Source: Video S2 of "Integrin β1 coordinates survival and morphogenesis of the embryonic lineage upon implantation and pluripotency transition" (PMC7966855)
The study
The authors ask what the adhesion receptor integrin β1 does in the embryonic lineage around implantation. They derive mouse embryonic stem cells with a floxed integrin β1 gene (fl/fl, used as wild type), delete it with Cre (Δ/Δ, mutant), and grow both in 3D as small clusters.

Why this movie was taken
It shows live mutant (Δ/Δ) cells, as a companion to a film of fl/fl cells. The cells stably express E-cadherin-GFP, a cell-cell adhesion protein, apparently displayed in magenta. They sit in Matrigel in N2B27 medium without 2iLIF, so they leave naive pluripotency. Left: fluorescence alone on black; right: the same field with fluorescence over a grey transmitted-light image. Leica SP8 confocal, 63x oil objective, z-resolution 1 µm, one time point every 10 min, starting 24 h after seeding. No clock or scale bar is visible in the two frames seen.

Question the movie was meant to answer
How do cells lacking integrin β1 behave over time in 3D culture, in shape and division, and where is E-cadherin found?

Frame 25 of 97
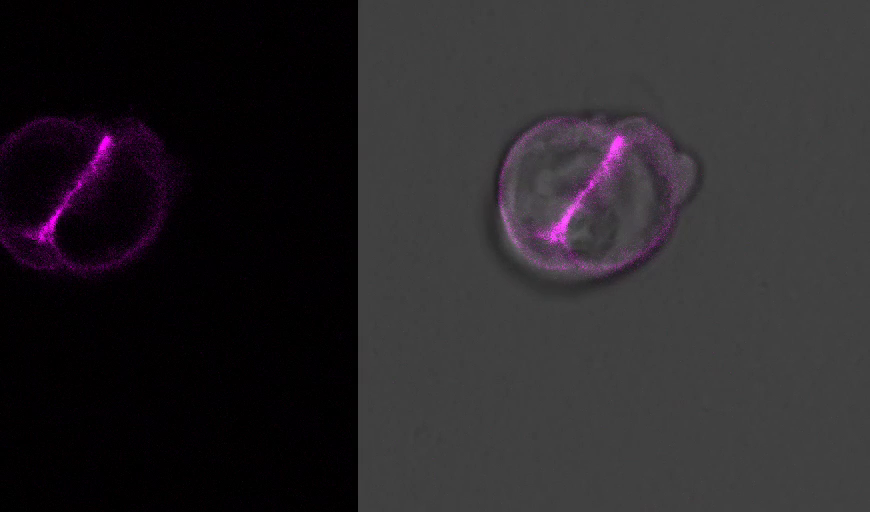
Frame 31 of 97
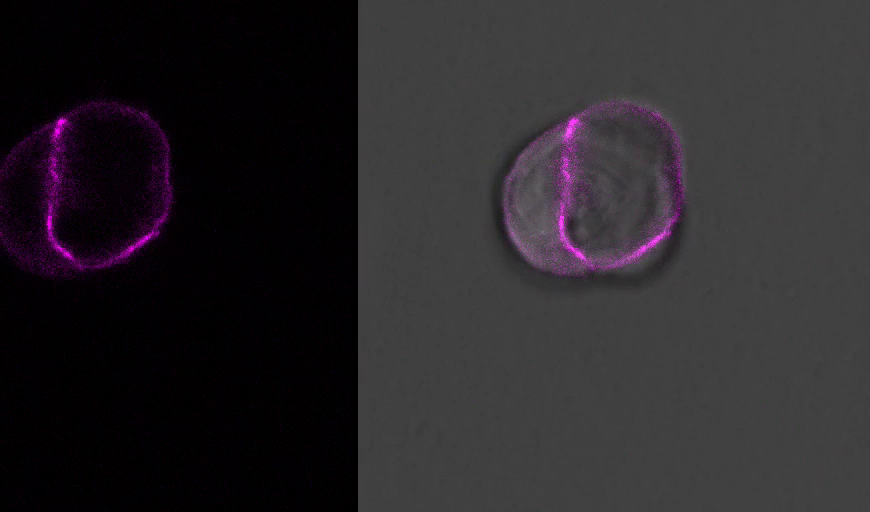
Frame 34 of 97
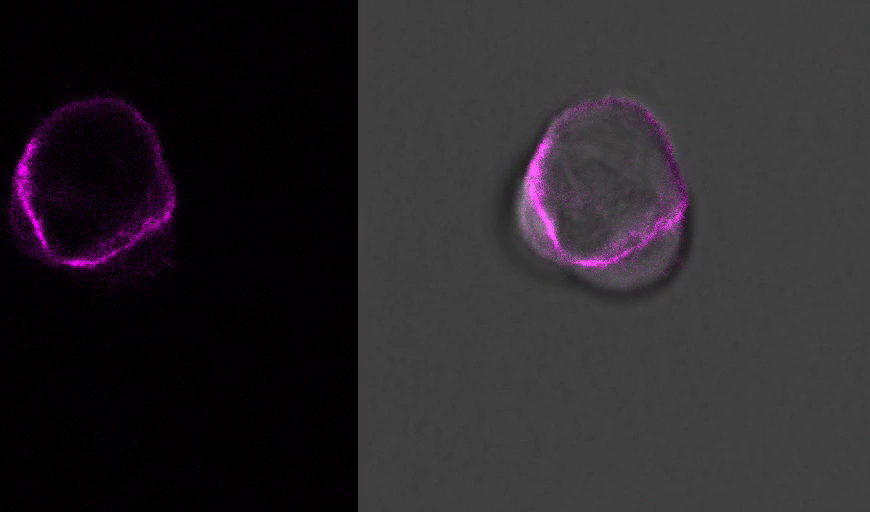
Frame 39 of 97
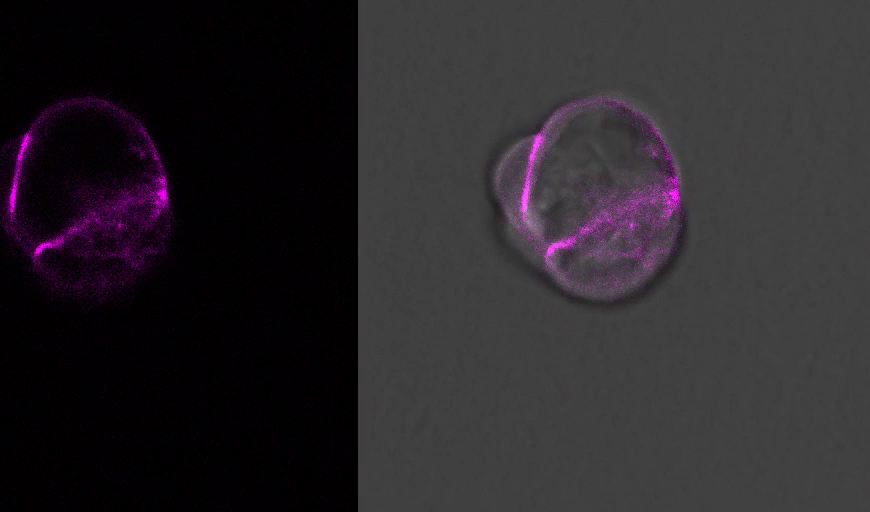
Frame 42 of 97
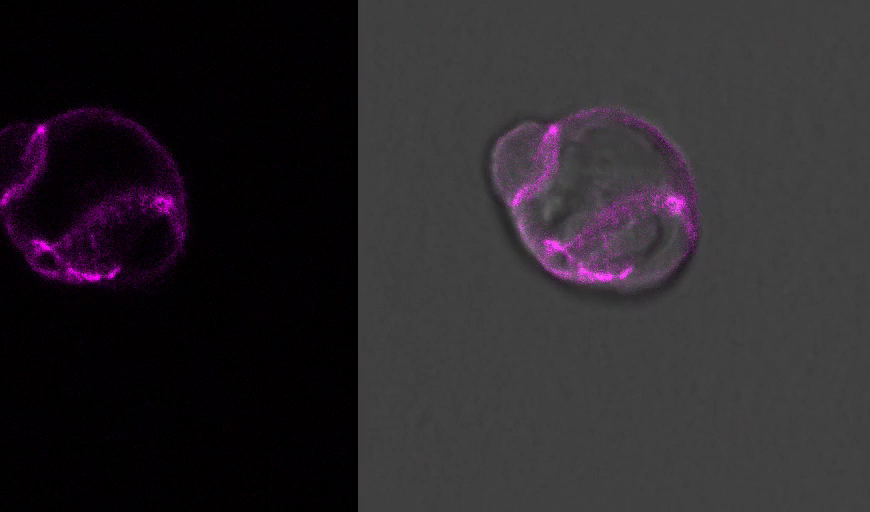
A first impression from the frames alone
The small body may be a cytoplasmic lobe pinched off the original neighbour, not a third cell. Frames: the main contact of frame 25 can be followed through frames 31, 34, 38 and 40 to the arc bounding the small body in frame 44. Over the same interval the neighbour on that side shrinks from a near-equal profile to a crescent and then a small sphere, while a pale body on another face of the rounded cell enlarges into the nucleated lower cell. No division is seen, and the small body shows no clear nucleus. Inference: one neighbour may have straddled the rounded cell with two lobes, then left one behind as an anucleate, E-cadherin-attached fragment. Blebbing and weak anchorage could favour this. Cytoplasmic fragmentation is known in early embryos, but the notes do not propose it as this body's origin. Rolling of a pre-existing third cell through the section is the main alternative; the wedge at the fork in frames 22-27 supports it.

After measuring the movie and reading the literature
Small E-cadherin-lined body on mutant stem-cell doublet
In the one filmed cluster of mouse stem cells lacking integrin β1, a small rounded body with no nucleus visible by eye stays joined by E-cadherin to one cell for over two hours; whether it was pinched off a neighbour cannot be told from the single plane shown, and the paper already pictures similar nucleus-free bodies as "blebs".

First, what could not be tested: no z-stack shows whether a neck joined the small body to its neighbour, and no DNA stain shows whether it lacks a nucleus. A texture test for a nucleus did not separate the body from the nucleated cells. Everything below concerns one body in one mutant cluster.

The cluster is of integrin β1-null mouse stem cells carrying E-cadherin-GFP. The first reader followed the contact between a central cell and its left neighbour, saw the neighbour dwindle to a small sphere, and suggested a pinched-off lobe.

The contact itself can be followed: an arc well above free-membrane brightness is present in 29 of 29 frames (22-50) and ends as the contact with the small body. At frame 31 a second arc, facing the future lower cell, lights up beside it; the two nearly fuse at 33-35, then bare membrane opens between them. The body is 58-73 px across against about 132 for the central cell, brightly joined to it, and followed in plane for 140 min. By eye it shows no nucleus, while both cells do.

If that is right, the body cannot be the whole neighbour, which had a nucleus at frames 21-24. Either the nucleated part moved to the lower position and left the body behind, or the whole cell rolled there and a separate body came into view. At frames 23-27 a third E-cadherin arm, 51-113 against 36-43, already walls off a wedge, so a third compartment, or a deep fold, preceded the supposed pinching. The shrinking profile is weak evidence, since the upper section also shrinks and regrows earlier as the cluster rolls. Against my own preference, the wedge is lost after frame 28, the arc is continuous, and no wall is seen between neighbour and lower cell at 31-33, although the lower cell is then out of focus. A small dying cell also remains possible; the paper shows such cells at the edge of later mutant clusters. I put pinch-off at one in four.

The one wild-type film shows no such body, which is too few to link it to genotype.

The paper already covers the object: E-cadherin-rich basal blebs in mutants, the caption of this movie, DAPI-negative E-cadherin-lined bodies in Fig 3C and blebs in Fig S2A. Fragments pinching off are known in embryos. What is left is one example's persistence and an open question of origin, which the original z-stacks with a nuclear marker would settle.

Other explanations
(a) The reader's reading: A straddled B and left one lobe behind (about 25%). For: one contact splits with free B membrane opening between; no third arm at the A/C notch at 31-33, though C is then mostly out of focus. Against: third arm at 23-27; no neck seen; two bodies rolling past each other give a similar map.
(b) A small or dying third cell, nucleus condensed or out of plane (about 17%). For: dark granule at 50-57; body texture not lower than that of nucleated cells; interior signal about 13 at 45-51, then 20-37 at 52-57, confounded by grazing the membrane; Fig 5B-C shows compact caspase-3-positive cells at the edge of Δ/Δ clusters, at 48 h under treatment. Against: the outline stays round and sealed at 43-57, without breakup; no normal nucleus by eye.
(c) Unequal or failed division of A (about 9%). For: about 140 min between A's last clear nucleus and C's. Against: no furrow or mitotic figure seen for A; wild-type mitoses are easy to see.
(d) A bleb or fragment of B sealed against it (about 7%). For: B also blebs. Against: junction-bright body/B contact continuous with the A arc. Outward blebs change between the 10-min frames by eye; lifetimes were not measured.

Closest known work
Nearest: PMC7966855 (source, opened), which pictures the same kind of object in fixed cells and captions this movie for blebs. Left as new: only that one such body stays joined in plane for 140 min, and an untested origin.
PMC6414319 (opened, passages): human ES cell dynamic blebs, reduced by laminin and prolonged by FAK inhibition; blebs retract, no sealed fragment in the passages read.
PMC10875028 and PMC8836137 (opened, passages): fragments pinching off blastomeres, tied to micronuclei, cytoskeletal disorder or abnormal cytokinesis; embryos, not ES clusters.
PMC9536838 (opened, passages): C. elegans germ-cell lobes cannibalised by endoderm without mitosis; similar lobe-loss idea, programmed and in another system.
PMC3741384 (opened, passages): multilobular GD25 cells after uncompleted cytokinesis in suspension, and cytokinesis uncoupled from karyokinesis on re-attachment; reported outcome is binucleate cells.
PMC9753465 (opened, passages): mESC clusters and E-cadherin; no passage on blebs or fragments.
PMC11092204 (not opened, abstract only): review of cytoplasmic fragmentation.

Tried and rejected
Transmitted-light texture as a nuclear test: ranges overlap, so it neither shows nor excludes a nucleus in the body. Watershed of A and C at 32-41 failed (compartments out of plane), so no volume-balance test. Silhouette solidity as a neck test stayed 0.973-0.988 and does not discriminate. Interior brightness as a sign of death is confounded by the plane grazing the body. Literature searches gave no paper on pinched-off lobes in ES clusters. Genotype confusion: mmc2 matches the Video S1 legend (2 to 4 cells), the main movie the S2 legend (blebs).

